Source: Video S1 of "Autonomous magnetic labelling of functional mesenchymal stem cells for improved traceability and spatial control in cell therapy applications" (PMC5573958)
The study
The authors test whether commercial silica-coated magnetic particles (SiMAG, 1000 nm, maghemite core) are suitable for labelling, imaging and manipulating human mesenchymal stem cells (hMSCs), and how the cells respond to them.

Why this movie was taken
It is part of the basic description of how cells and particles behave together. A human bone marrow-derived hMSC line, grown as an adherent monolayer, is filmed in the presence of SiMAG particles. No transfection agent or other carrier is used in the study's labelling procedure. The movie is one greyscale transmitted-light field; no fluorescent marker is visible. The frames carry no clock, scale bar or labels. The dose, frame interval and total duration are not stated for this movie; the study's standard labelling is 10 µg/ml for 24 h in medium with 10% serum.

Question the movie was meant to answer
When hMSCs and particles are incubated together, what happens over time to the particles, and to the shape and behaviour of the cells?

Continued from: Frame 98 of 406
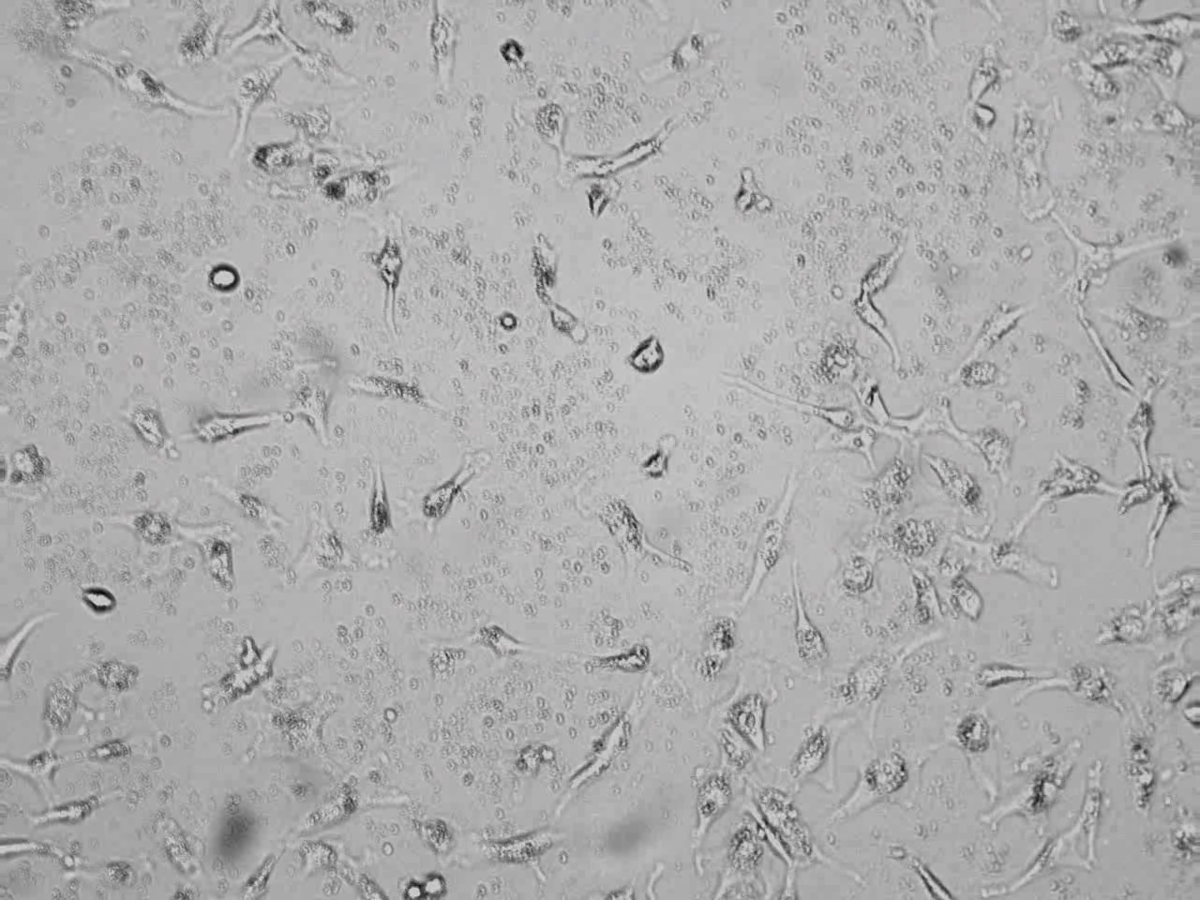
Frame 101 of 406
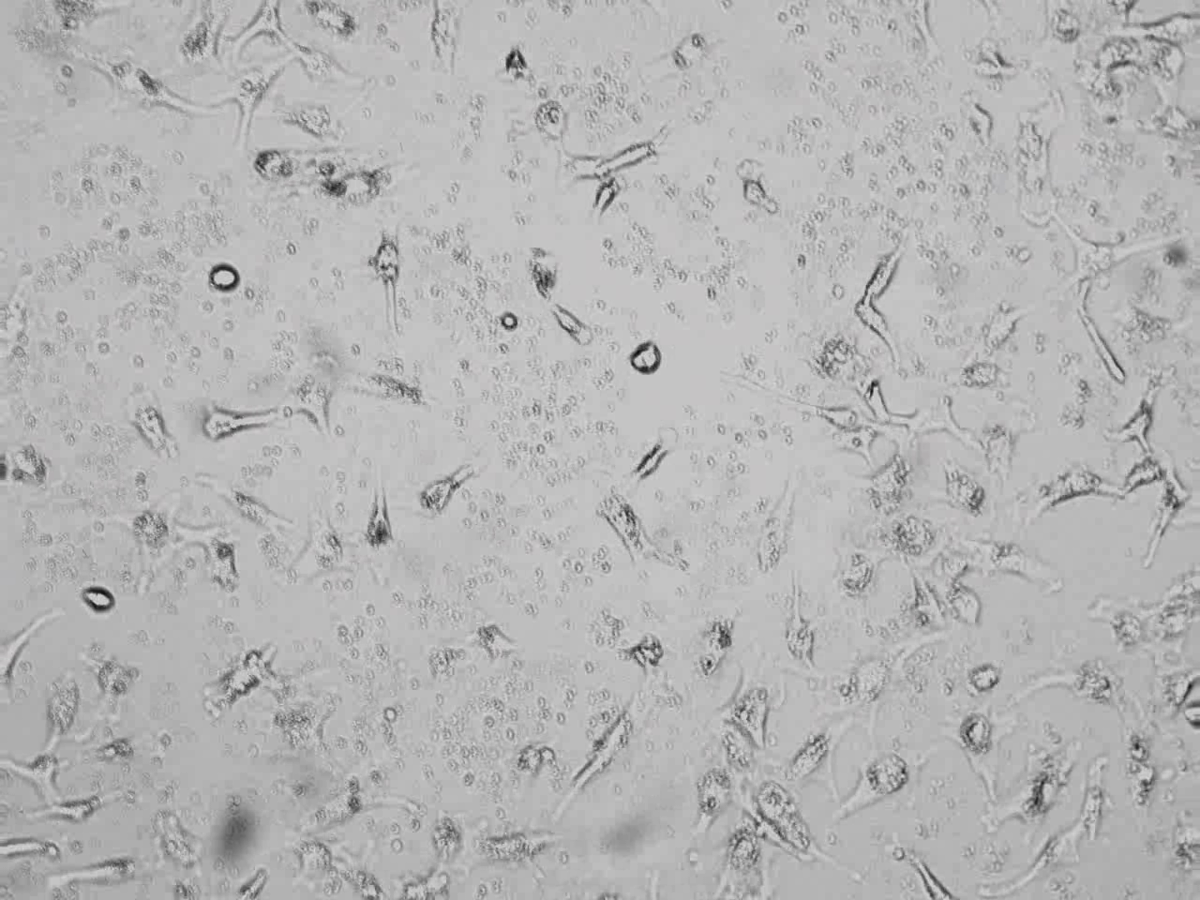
The stem cells keep reshaping and moving with their loads, and division is followed by quick re-adhesion. The rounded pair at the bottom edge loses its bright, spherical outlines and flattens, probably as mitotic cortical tension falls and integrin adhesions rebuild. In the open centre, a small compact cell lengthens into a spindle behind a pale, rounded leading tip. This suggests polarised protrusion, though the tip could be a bleb as well as a lamellipodium. Just above it, a teardrop cell draws in its point and becomes nearly spherical; it may be entering mitosis, but it has not split.

Contacts are also being released. In the lower centre, the thin process linking two cells disappears from view as the right-hand one shortens into a compact body, fitting myosin-driven retraction. The persistently round upper-left cell is unchanged. Resting particles mostly hold their pattern, so cell shape is changing faster than particle collection here.

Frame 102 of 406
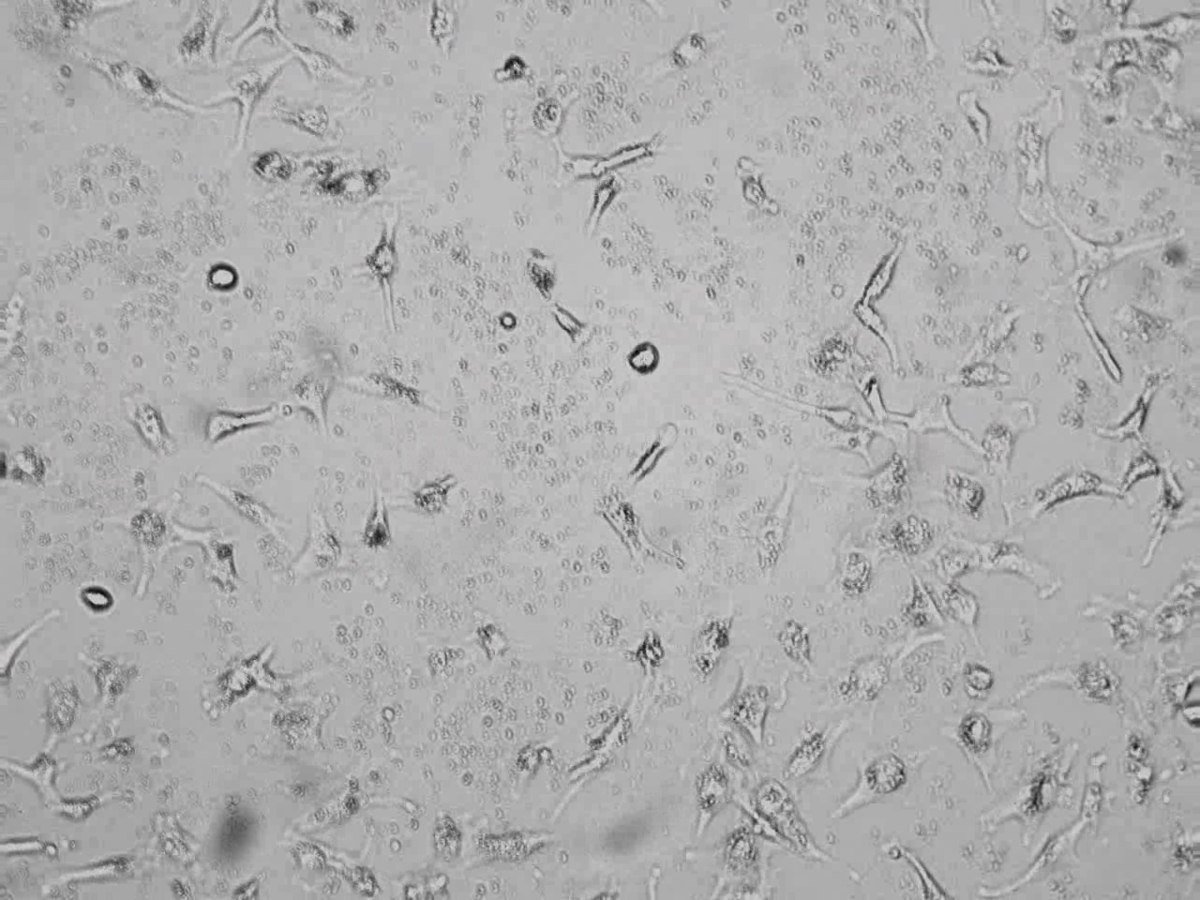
The stem cells go on protruding and retracting out of step with one another, and their loads stay with them. In the lower centre, the granular cell on the left of the recently broken link draws in its remaining side process and becomes compact. Left of centre, a teardrop cell shortens its tapered process and draws its granules into a tighter body. Both changes fit myosin-driven contraction with adhesion release, and show that loaded cells can still pull themselves in.

Protrusion continues elsewhere. The open-centre spindle keeps its pale, rounded tip, which makes a brief bleb less likely but does not exclude one. Above it, another spindle's blunt tip splays into a wider, angular end, probably through actin-driven spreading.

The newly rounded central cell has not split, so mitosis remains unproven, and the persistently round upper-left cell is unchanged. Resting particles hold their pattern; no new uptake can be claimed from this step.

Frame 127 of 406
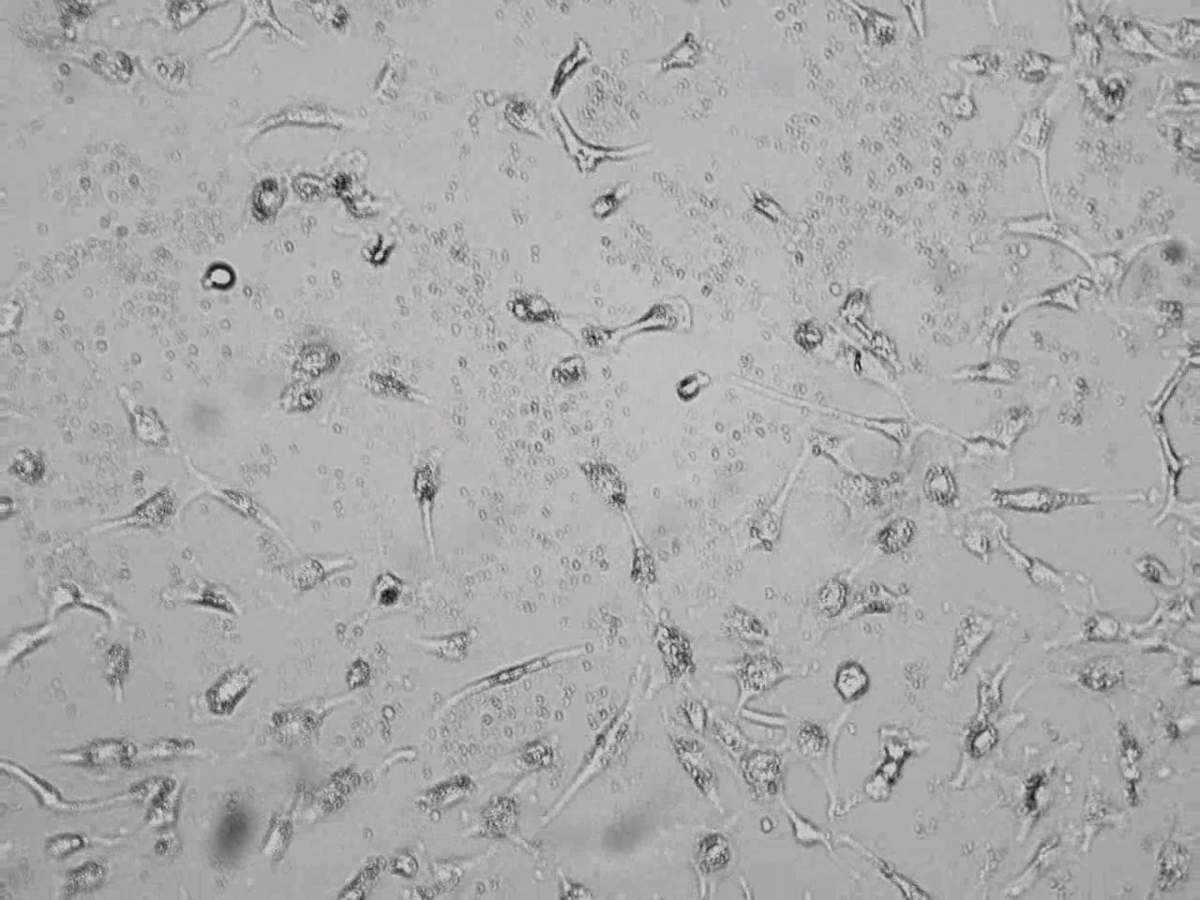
The stem cells divide while carrying collected particles, the strongest evidence so far that the load does not block mitosis. The granule-rich tailed cell below the upper-left cluster withdraws its processes, becomes a sphere and pinches in two; a dark granular cell in that cluster and a loaded cell at lower right do the same. The unresolved central sphere also splits almost at once, so its rounding was mitotic; its daughters quickly spread, and one makes a broad, fan-like front. Rounding takes longer than the pinch and respreading. Daughters probably inherit shares of any internalised particles, diluting the load per cell.

Collection also continues: near the centre, a crawling cell reaches a small, stationary ring-like body, holds it at its edge, and the body then no longer appears separate. Membrane capture followed by engulfment fits, although it may be debris rather than a particle clump, and it could still lie on the surface. Resting particles persist between cells, and the persistently round upper-left cell remains unchanged.

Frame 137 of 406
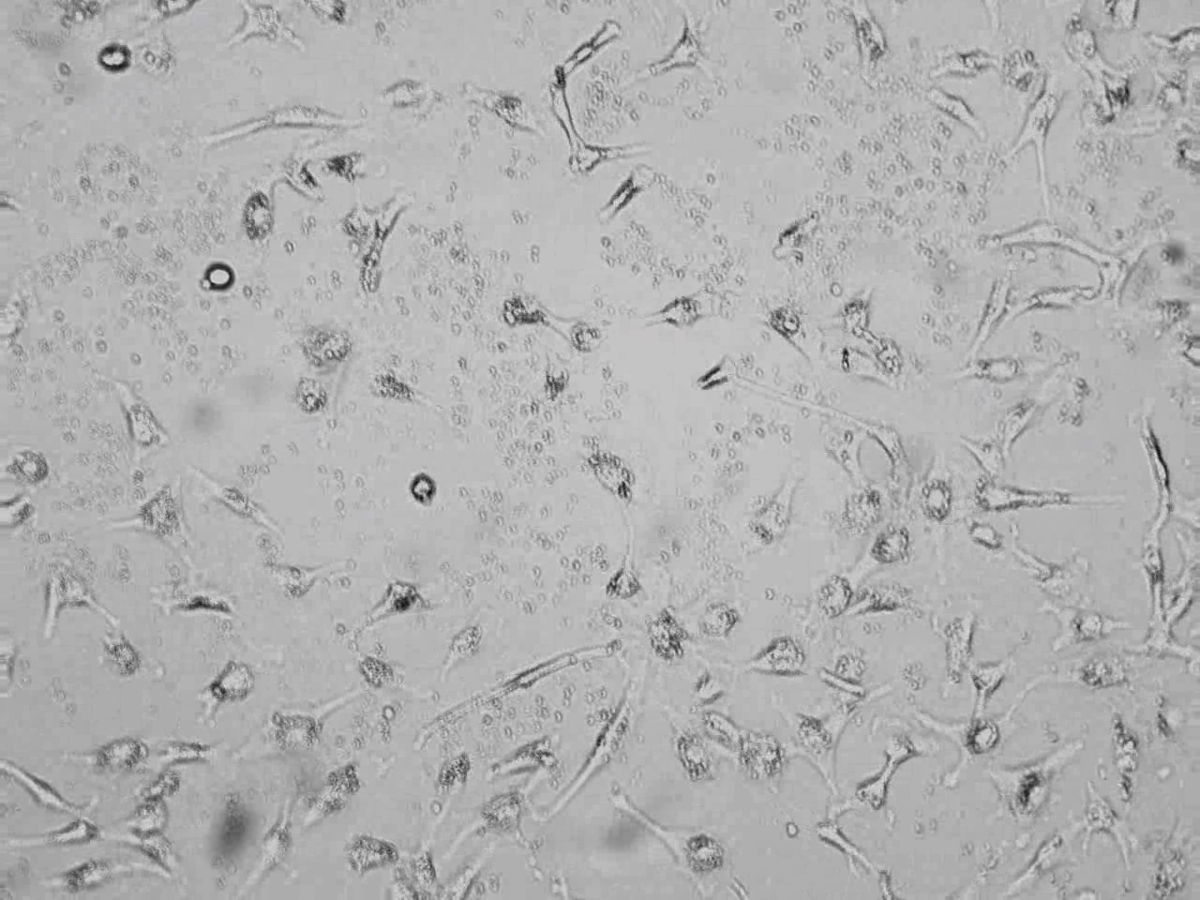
Cells that have collected particles keep entering and leaving mitosis, and the slow part is detaching rather than dividing. The granule-packed, tailed cell left of centre steadily shortens its tail and becomes a compact, bright-edged sphere. This fits adhesion release and cortical actomyosin tension before division, but it has not split, so stress remains possible; a cell near the top-left corner rounds similarly. The sphere at lower right pinches into a figure-eight and its daughters flatten almost at once, while the dark compact body below the upper-left cluster spreads into elongated, forked processes.

Intercellular links are also giving way. In the centre, the cell with the fan-like front withdraws that front, its connection to its neighbour thins and is lost, and both bodies become more compact. Lower down, a loaded cell lets go of the cell below it but stays tethered to the one above, consistent with uneven adhesion and myosin-driven pulling.

Resting particles largely hold their pattern, so little new collection is evident, and the persistently round upper-left cell is unchanged.

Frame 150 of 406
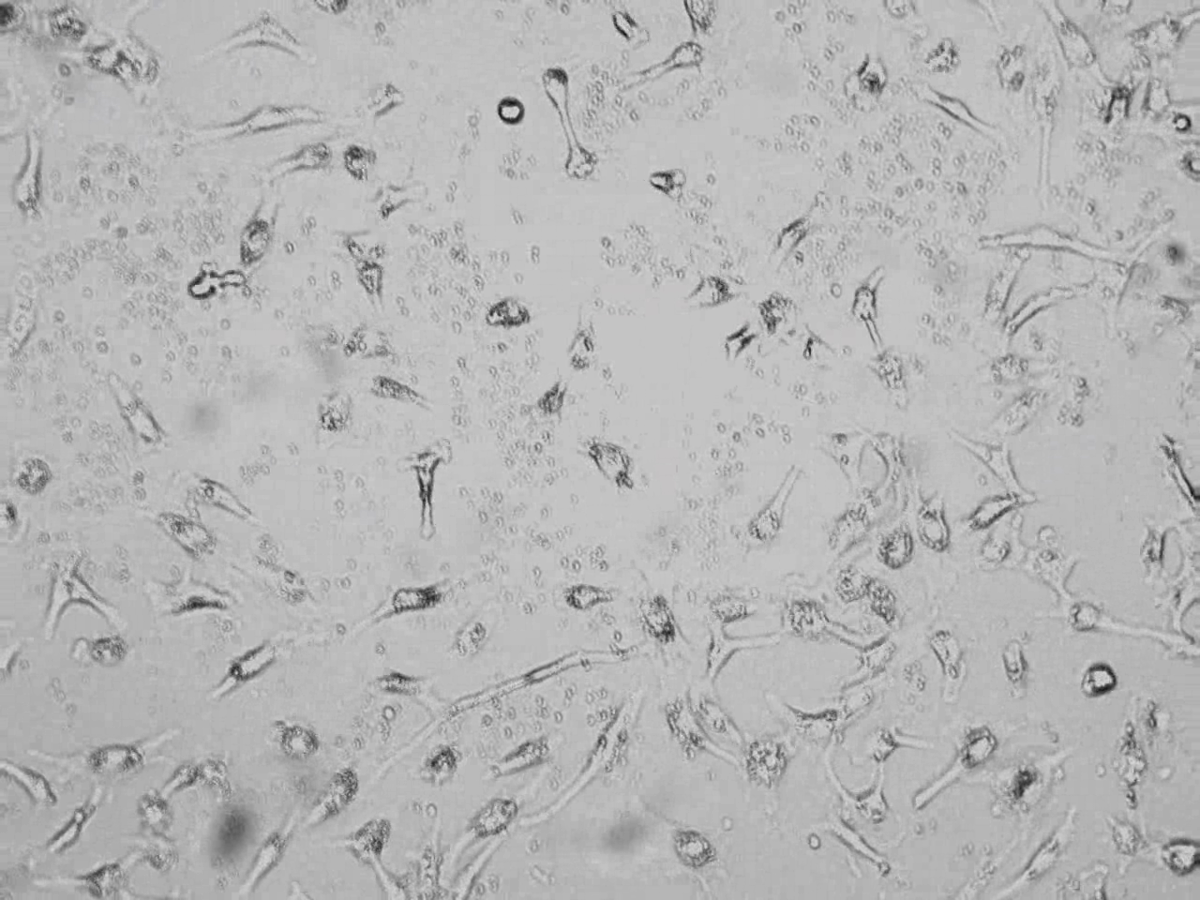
The stem cells complete two more divisions, one of them in a visibly loaded cell. The granule-packed cell left of centre, which I had left open, pinches into a figure-eight almost at once. Its daughters then lengthen apart along the division axis and push out pale, blunt ends, consistent with actin-driven spreading as cortical tension falls. The sphere near the top-left corner follows the same sequence. Near the top, a granular cell draws in and becomes a new sphere, still undivided.

The persistently round upper-left cell finally changes, after more than a hundred frames: it loses its circular outline and throws out small rounded lobes, one on a narrow neck reaching toward its neighbour. The abrupt, bubble-like lobes look more like blebbing than orderly spreading, so damage, abnormal mitotic exit and delayed respreading all remain possible; no clear pair has formed.

Loaded cells near the centre also release their thin links to neighbours and shorten, probably by myosin-driven retraction. Resting particles largely hold their pattern, so no new collection is clear.

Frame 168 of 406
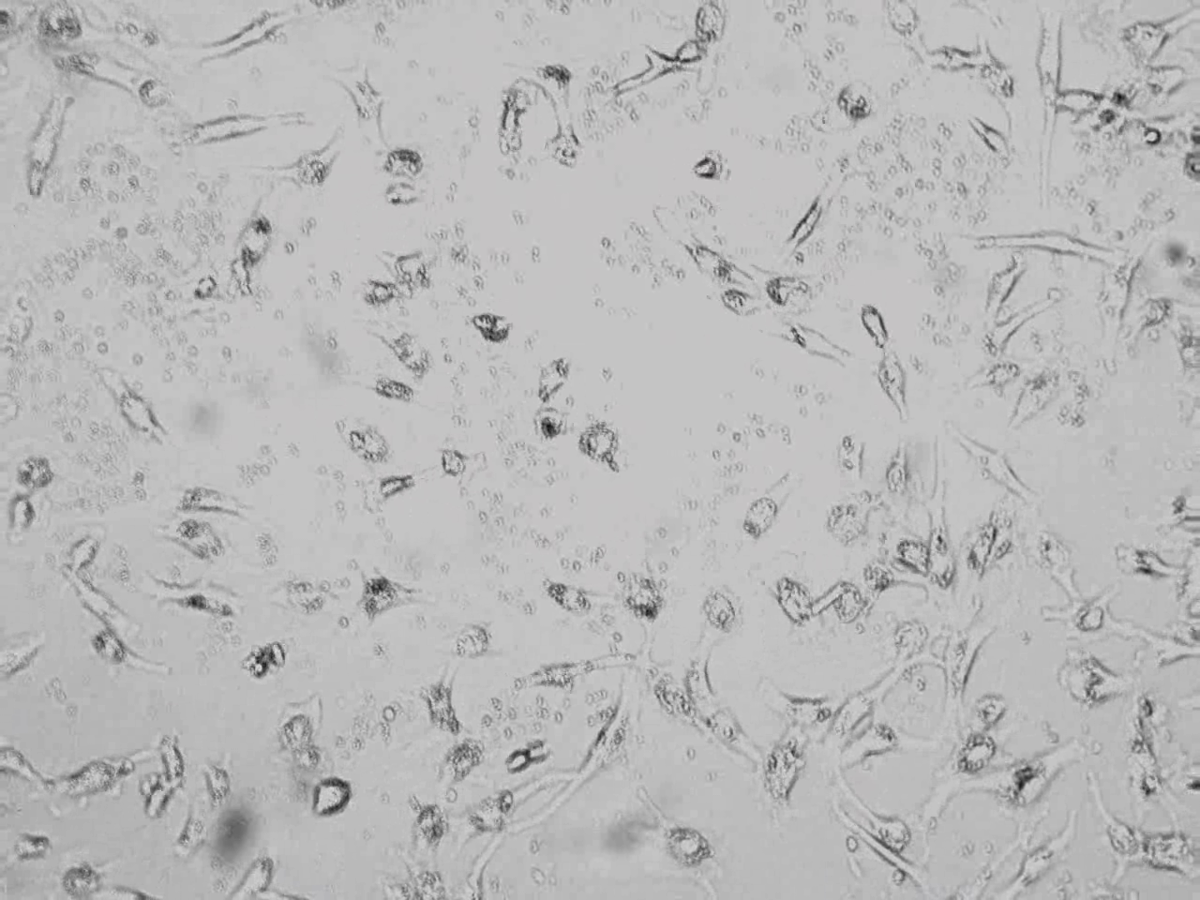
The stem cells pass through a cluster of divisions, with slow rounding and a much faster pinch and respreading. The sphere I left undivided near the top splits and flattens into elongated daughters, as does the sphere at lower right. A cell in the lower centre goes from rounding to paired bodies within this interval, while another nearby has rounded but not split. A spindle at lower left rounds into a small dense sphere and then turns lumpy without a clean cleft, so its division is not established. Left of centre, the daughters of the granule-packed cell crawl apart until only a thin strand joins them, probably a late intercellular bridge under traction.

A cell right of centre pushes out a long pale process, with its body edging after it, fitting actin-led protrusion. The persistently round upper-left cell blebs on several sides, then its dark rim fades into a wide, pale, empty-looking outline, leaving a small ring-like body among fragments. That sequence favours rupture and death over delayed respreading, though its cause is unknown. Particles look thinner around the central cells, but image smoothing prevents a firm claim of new uptake.

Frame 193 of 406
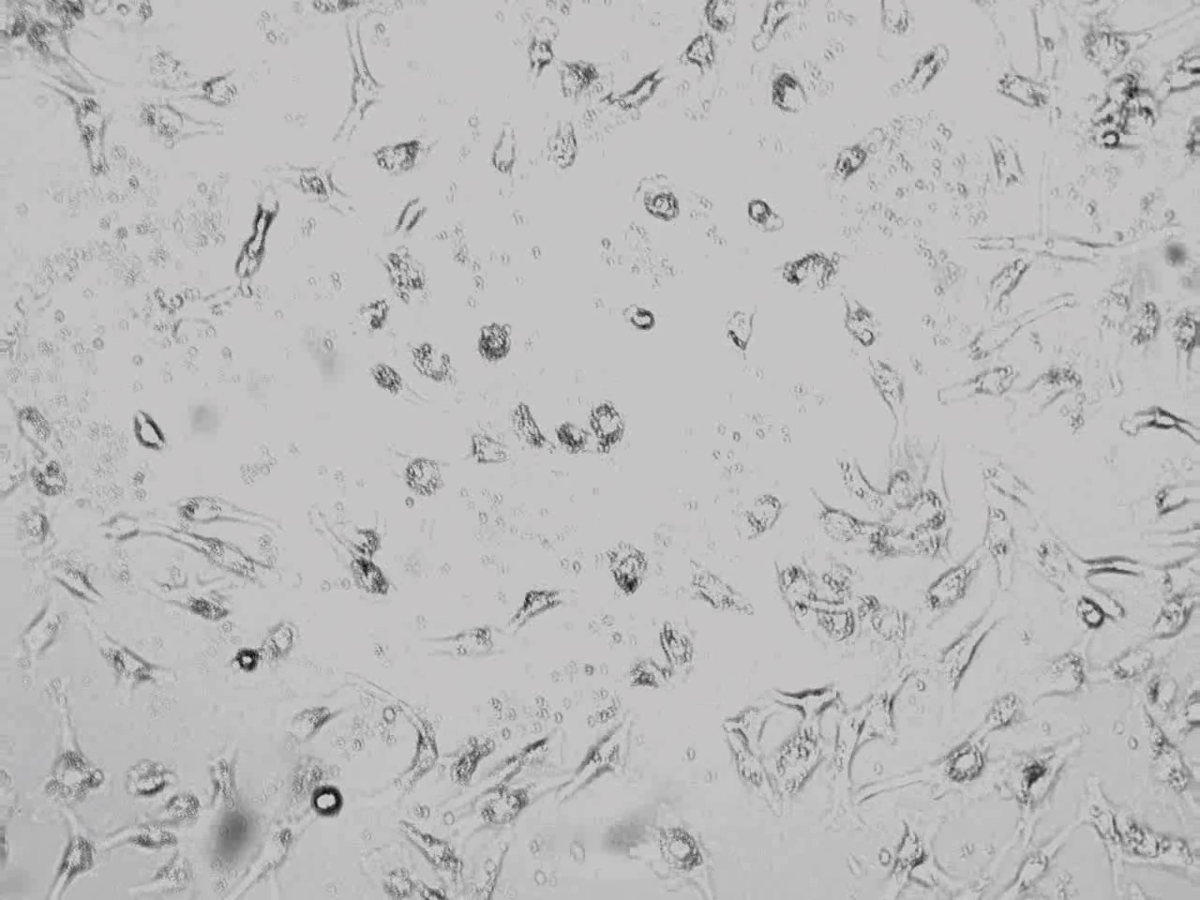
The stem cells are gathering particles into compact, bumpy bodies while still crawling and dividing. Around several central cells, particle-sized bodies form rosettes, and the ground between them is sparser. A cell right of centre spreads a broad pale front and crosses the edge of a resting patch before contracting. Actin-driven sweeping, membrane capture and inward transport would fit, although the rosettes could be surface-bound particles or vesicles.

In the upper left, a loaded cell shortens, briefly forms a figure-eight and quickly re-elongates. In the crowded right-hand group, another cell rounds, splits and rejoins its neighbours, so dense loading still permits mitosis and re-adhesion. An isolated left-hand spindle has just contracted into a bright oval, perhaps beginning mitosis.

Two lower-left spheres stay round as others divide and respread. The smaller one forms when the lumpy body rounds up again without splitting, so failed cytokinesis, detachment or death is possible. The remains of the ruptured upper-left cell do not recover: they shrink into thin strands and a small ring.

